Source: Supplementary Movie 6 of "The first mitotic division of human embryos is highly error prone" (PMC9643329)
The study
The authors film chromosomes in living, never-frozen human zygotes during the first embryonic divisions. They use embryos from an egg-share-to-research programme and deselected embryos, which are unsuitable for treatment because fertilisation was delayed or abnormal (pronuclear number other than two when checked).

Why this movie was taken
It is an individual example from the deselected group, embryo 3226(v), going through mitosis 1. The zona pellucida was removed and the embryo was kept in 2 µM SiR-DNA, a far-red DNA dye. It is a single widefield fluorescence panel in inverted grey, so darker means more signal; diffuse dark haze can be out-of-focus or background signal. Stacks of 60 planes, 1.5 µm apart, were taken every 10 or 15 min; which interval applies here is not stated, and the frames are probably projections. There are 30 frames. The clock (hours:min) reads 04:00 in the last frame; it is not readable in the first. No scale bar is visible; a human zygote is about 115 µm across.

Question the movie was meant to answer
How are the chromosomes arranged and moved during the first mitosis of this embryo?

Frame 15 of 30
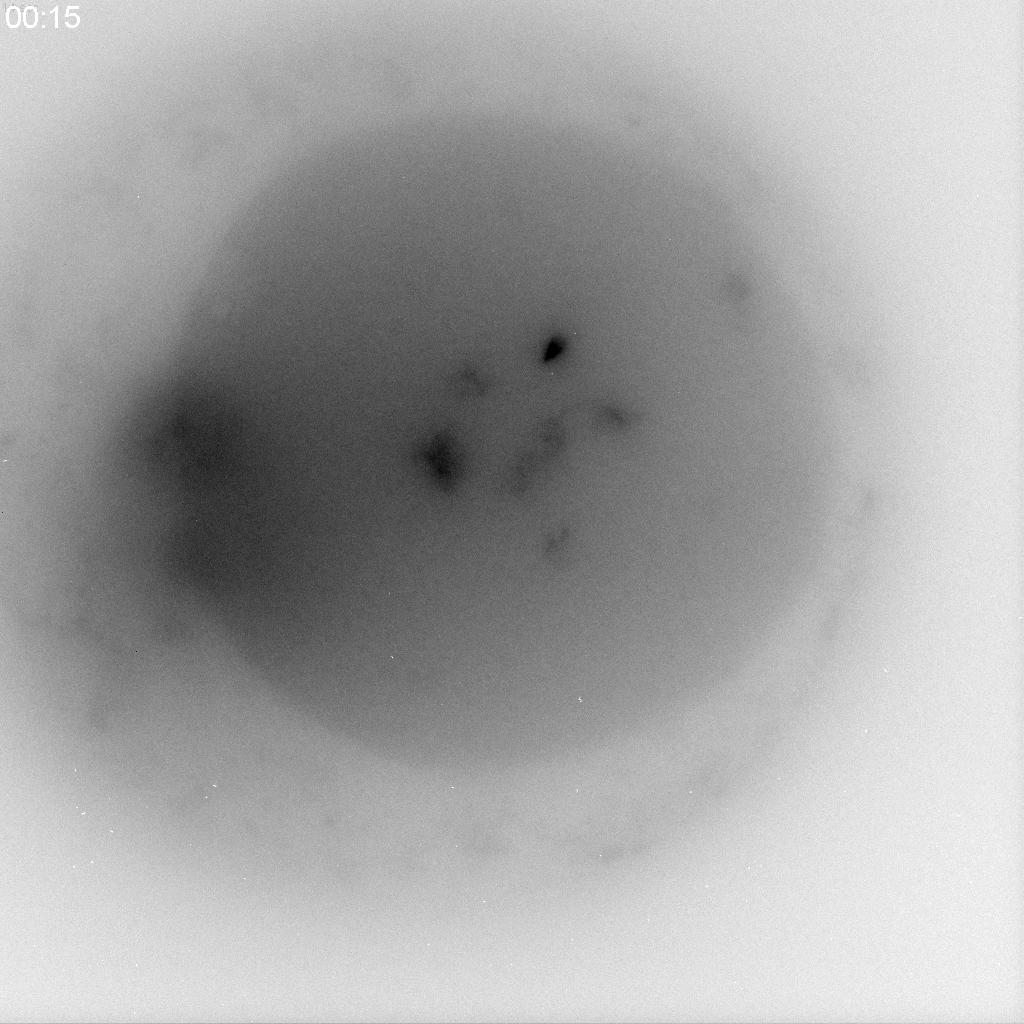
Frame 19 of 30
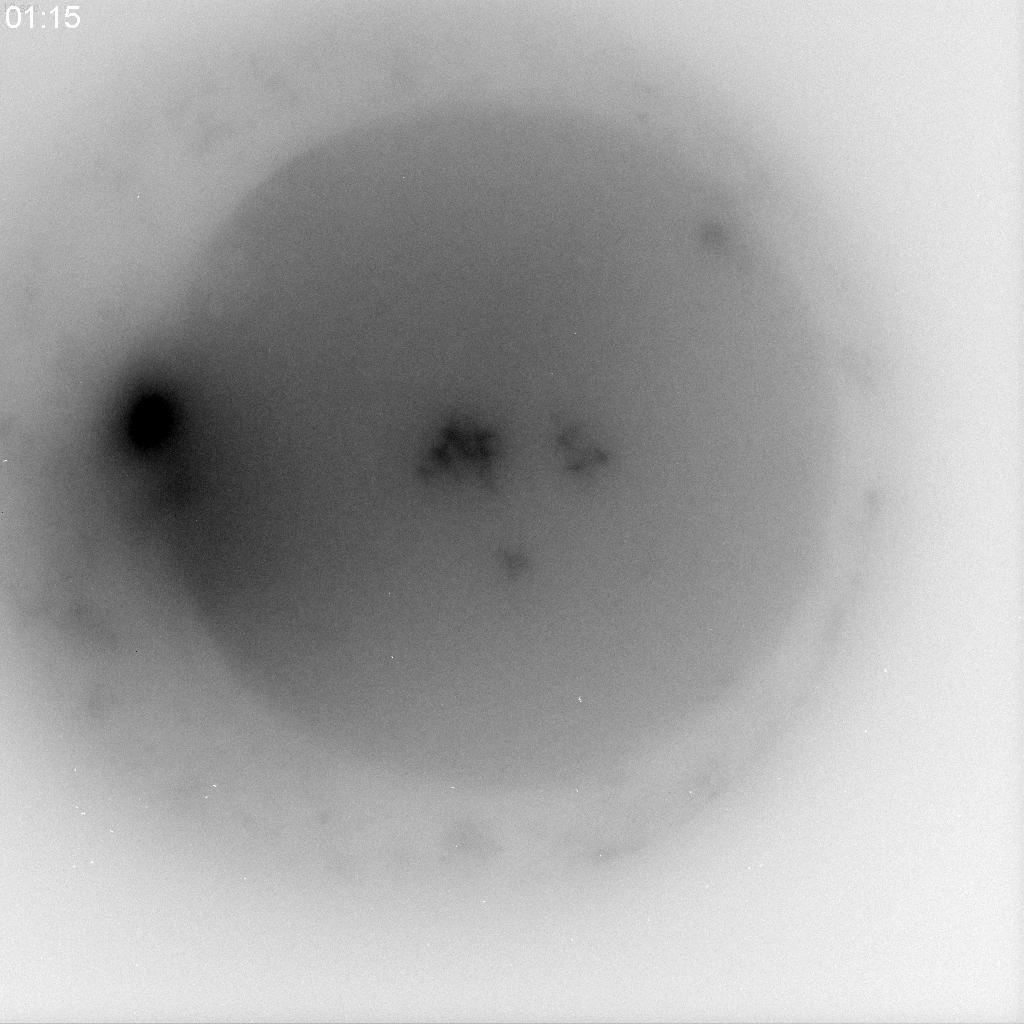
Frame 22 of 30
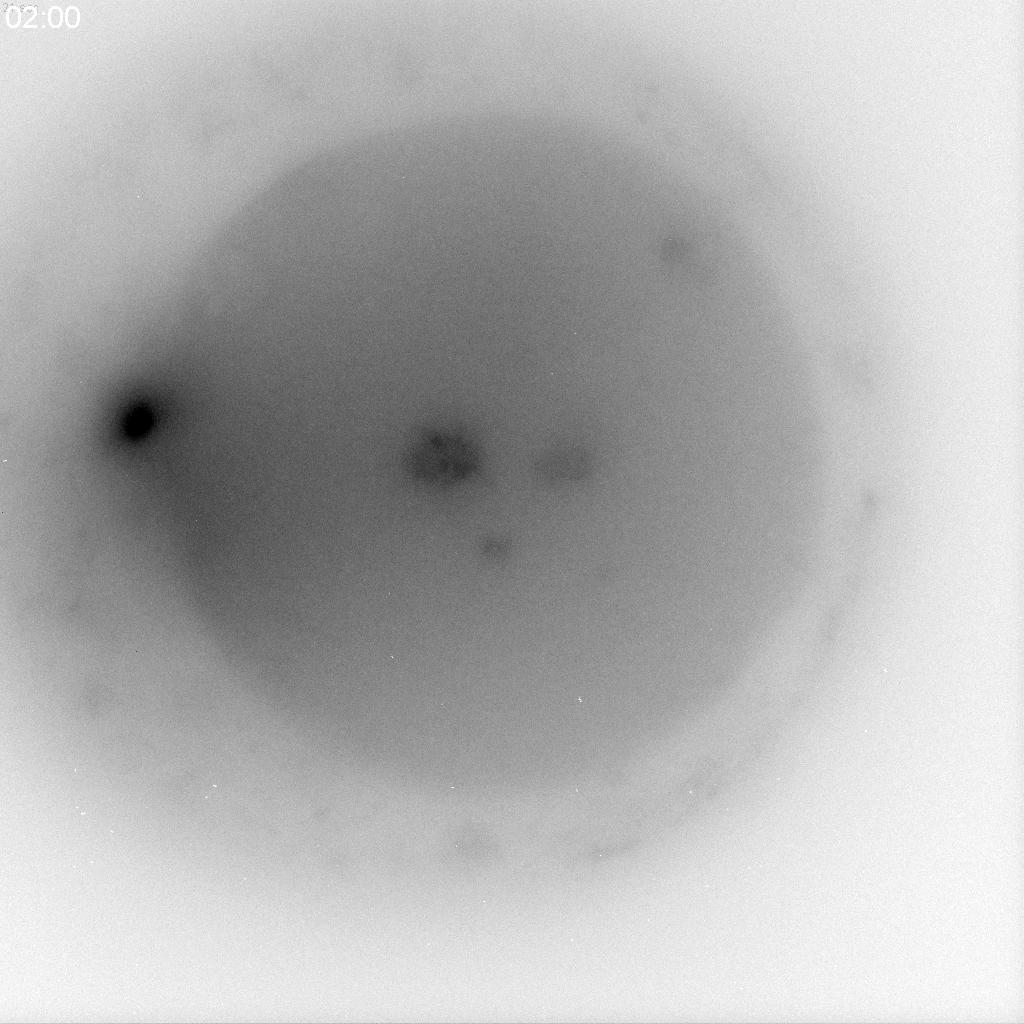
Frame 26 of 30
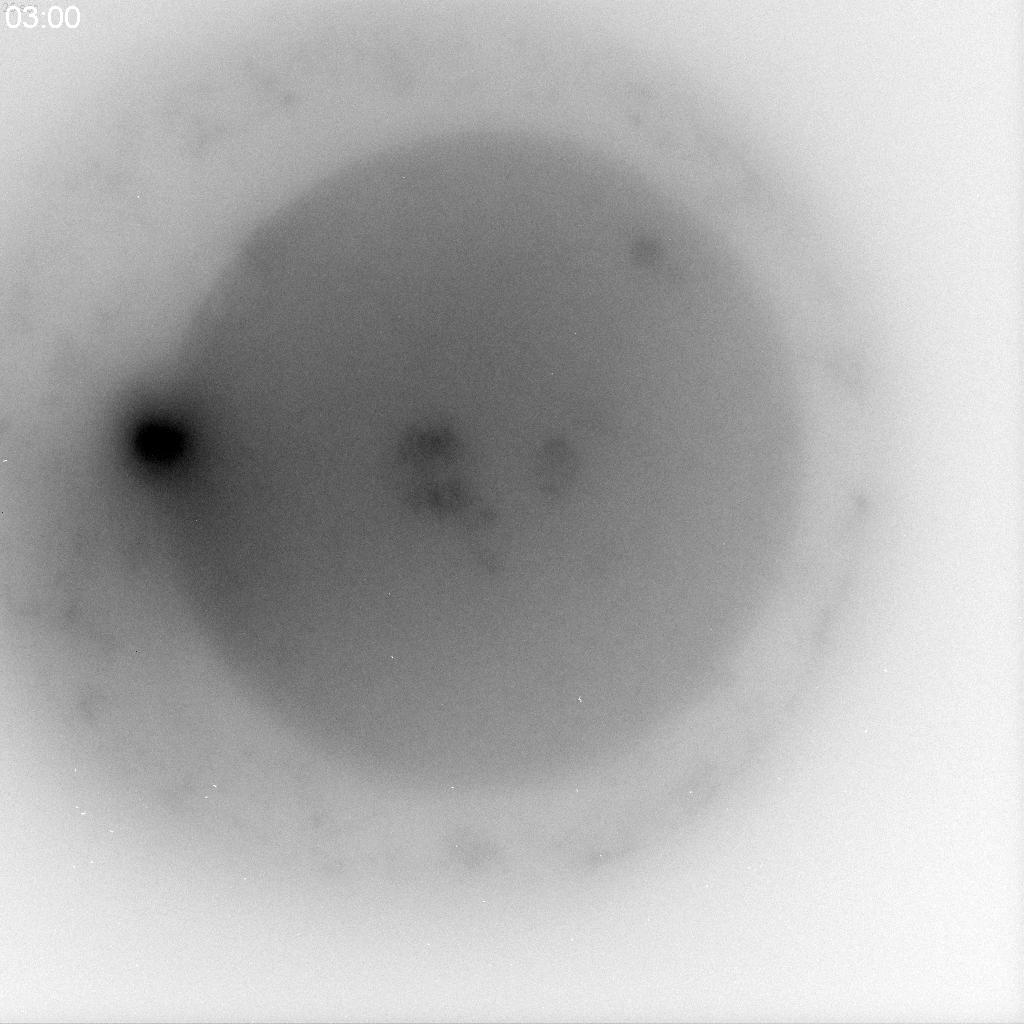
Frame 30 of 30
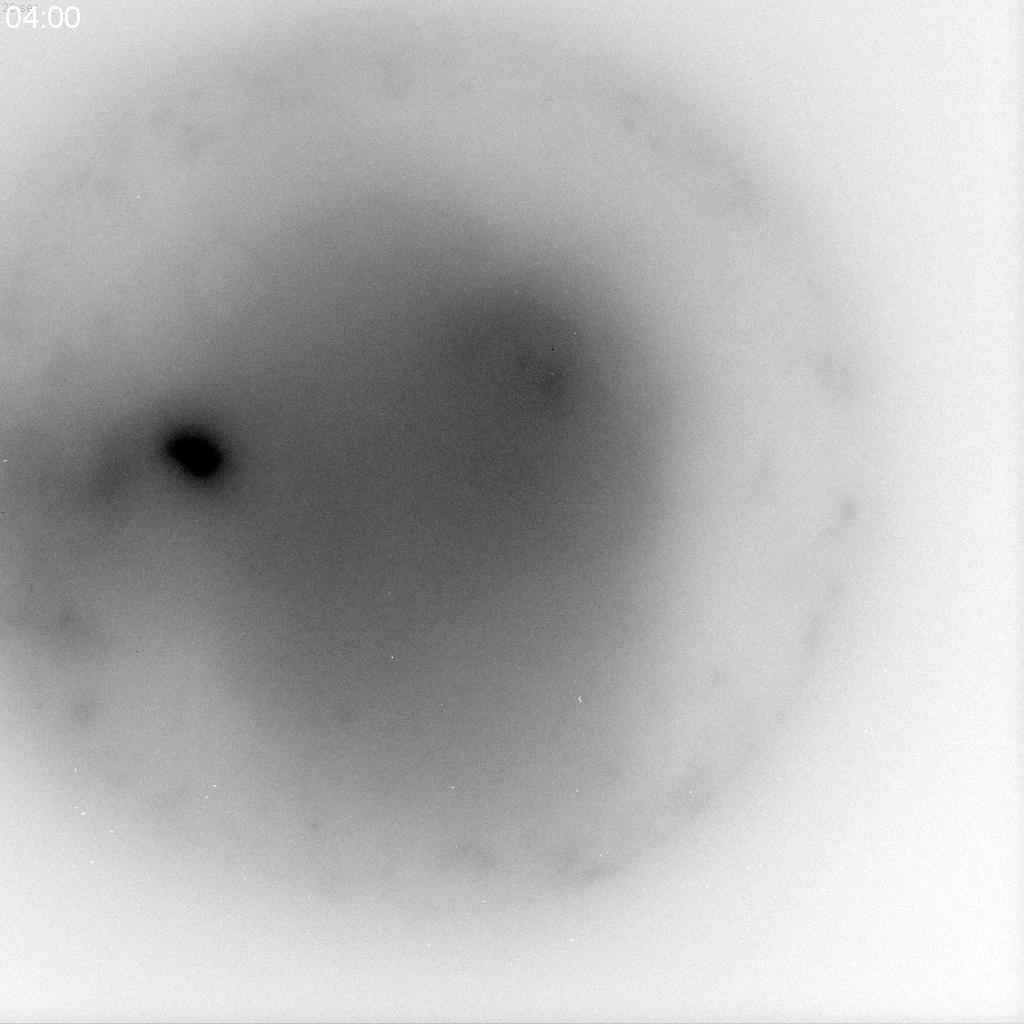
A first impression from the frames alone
A small chromatin group lies toward one future pole for over two hours, yet anaphase starts. Seen: the small group sits to the side of the dense group that later becomes one pole direction, roughly 20 µm away. This is farther from the dense group's centre than either daughter mass travels. It approaches and stretches only by 02:45. After the split, faint pieces lie between the daughter masses and beside one of them. Established knowledge: unaligned polar chromosomes normally delay anaphase through the spindle checkpoint, which is reported to be weak in early mammalian embryos. Inference: these are polar chromosomes, attached late or wrongly, that failed to hold anaphase. This adds a polar position, and a test of the checkpoint, to the earlier 'late-captured' reading.

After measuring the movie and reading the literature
Stray chromosomes stay off the plate until anaphase
In one abnormally fertilised human zygote, a small clump of chromosomes stayed outside both main chromosome groups for nearly three hours and the cell still began dividing; the clump may then have split, leaving a straggler that the authors label a lagging chromosome.

What cannot be tested comes first: no spindle, kinetochore or checkpoint marker and no depth, and one embryo (1 of 1). The cause is therefore open.

The observation holds. When the pronuclei break down (frame 14, 00:00) a small clump of DNA appears below and between what become two metaphase plates. Its signal is near background in earlier frames and rises with the other chromosomes, so it is chromatin, unlike a faint spot in Movie 5 that is present beforehand and stays single. At Fig. S2b's scale (0.16 µm/px) it lies 19-20 µm from the dense group from 00:30 to 01:45, about 17 µm until 02:30 and 14 µm at 02:45; from 00:45 it is 16-25 degrees off the later division axis. Each daughter mass moves only about 11 µm by frame 28. It is off the plate in all 12 frames before anaphase. Two corrections: the approach starts around 02:00, and the clump is about as far from the right-hand plate as from the dense one.

Between 02:45 and 03:00 the dense group splits. In place of the clump are two faint pieces, 7, 10 and then about 12 µm apart. One ends between the dense daughters, the other beside the lower one. The clump may have divided. Against that, the pieces hold only about 55% of its earlier signal, some positions were set by eye, and the middle piece could come from the dense plate.

'Polar chromosomes that failed to hold anaphase' is only partly supported. The pole-side position is seen in projection, but the plate looks tilted. The checkpoint part has evidence against it: in Fig. S3a this embryo enters anaphase about 180 min after breakdown against a 135 min median, the latest of 18 complete deselected movies. That suits delay then slippage, or late attachment; the double plate could also explain it. In Movie 8 a stray chromosome aligns by about 03:30 and anaphase follows about 90 min later. None of the four testable other movies (1, 3, 5, 8) shows a group off the plate at anaphase.

The source paper shows the clump unlabelled and marks the middle piece as a lagging chromosome, without linking them; its schematic omits the clump. It gives the pronuclear number as 3PN in Fig. S2b but n/a in Fig. S3a. Anaphase with unaligned chromosomes is known in mouse zygotes and 2-cell embryos, and misalignment in human blastocysts. This is a single human-zygote case of a known kind. What is left as new is the suggestion that one scored lagging chromosome may never have been on the plate. The full z-stacks would be the first test.

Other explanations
1. Late capture satisfied the checkpoint just before anaphase (about 0.4 as the checkpoint reading; compatible with the positional account). For: approach from 16.6 to 14.2 µm in the last interval, and apparent separation of pieces. Against: still far from the plate at 02:45; attachment unseen.
2. Weak or slipped checkpoint with polar, wrongly attached chromosomes (about 0.4). For: anaphase while unaligned; mouse precedent. Against: this embryo is late, not on time; Movie 8 starts anaphase only after its chromosome aligns.
3. A third mini-spindle or pole, or a group belonging to the right-hand spindle (about 0.2). For: Fig. S2b calls it 3PN; equidistant from both plates. Against: later pieces lie by the dense pair; no nucleus of its own can be followed.
4. Beside, rather than beyond the pole of, a tilted spindle; 'polar' is a projection effect (about 0.25). For: broad plate before f25. Against: by f27 the daughters separate clearly within the image plane.
5. Non-chromosomal SiR-DNA blob (under 0.05). Movie 5 has a faint blob near its plate, visible before PNBD, that stays single. The group here appears at PNBD and changes shape.
6. The straggler came from the dense plate, not from the small group (about 0.35). For: only about 55% of the group's signal is found in the two pieces, and the upper piece touches the lower daughter in f26-27. Not excluded at 15-min sampling.

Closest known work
Nearest: PMC10965688 (opened): mouse zygotes and 2-cell embryos with chromosomes visibly off the plate, Mad1 not always on them, in one case Mad1 retained into anaphase entry; embryos said to lose response to single uncongressed chromosomes, citing Vázquez-Diez 2019 (not opened). Same: anaphase with unaligned chromosomes and a checkpoint reading. What is left as new: one human zygote, a several-hour position record of a group, and a possible link to a lagging piece; no marker.
PMC9643329 (source, opened): same embryo and LC; does not describe the unaligned group or link it to the LC. Its Movie 8 embryo aligns the last chromosome before anaphase.
PMC7618924 (opened): human blastocysts with misaligned chromosomes before anaphase, lagging chromosomes and micronuclei; it says severe misalignment can result in lagging. Same: human, misalignment to lagging. Differs: stage.
PMC11199590 (opened): human 2PN zygotes with dual, defocused spindles and multinucleation. Differs: no unaligned polar group in the passages found.
PMC8563290 and PMC9528162 (abstracts only): bovine dual spindles and multipolar zygotic division.
PMC9066052 (abstract only): misaligned chromosomes beyond the spindle's exclusion zone delay mitosis and missegregate.

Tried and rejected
Background blob: rejected by onset at PNBD, against the Movie 5 blob (that tracker may hop in f17-20 and loses it at f30). Signal conservation across the split: came out against a clean two-way division (about 55% recovered). A faint fourth spot near (598,574) in f24-25, 6-7 SD, was not interpreted. Micronucleus from the pieces: a faint spot at (465,586) in f29 is too weak and f30 is unfocused. Movie 3 has faint off-plate spots (4.5-6.8 in f7-12) that do not clearly behave as chromosomes; this limits 'absent elsewhere' in that movie. A test of the checkpoint is impossible with one embryo and no markers.

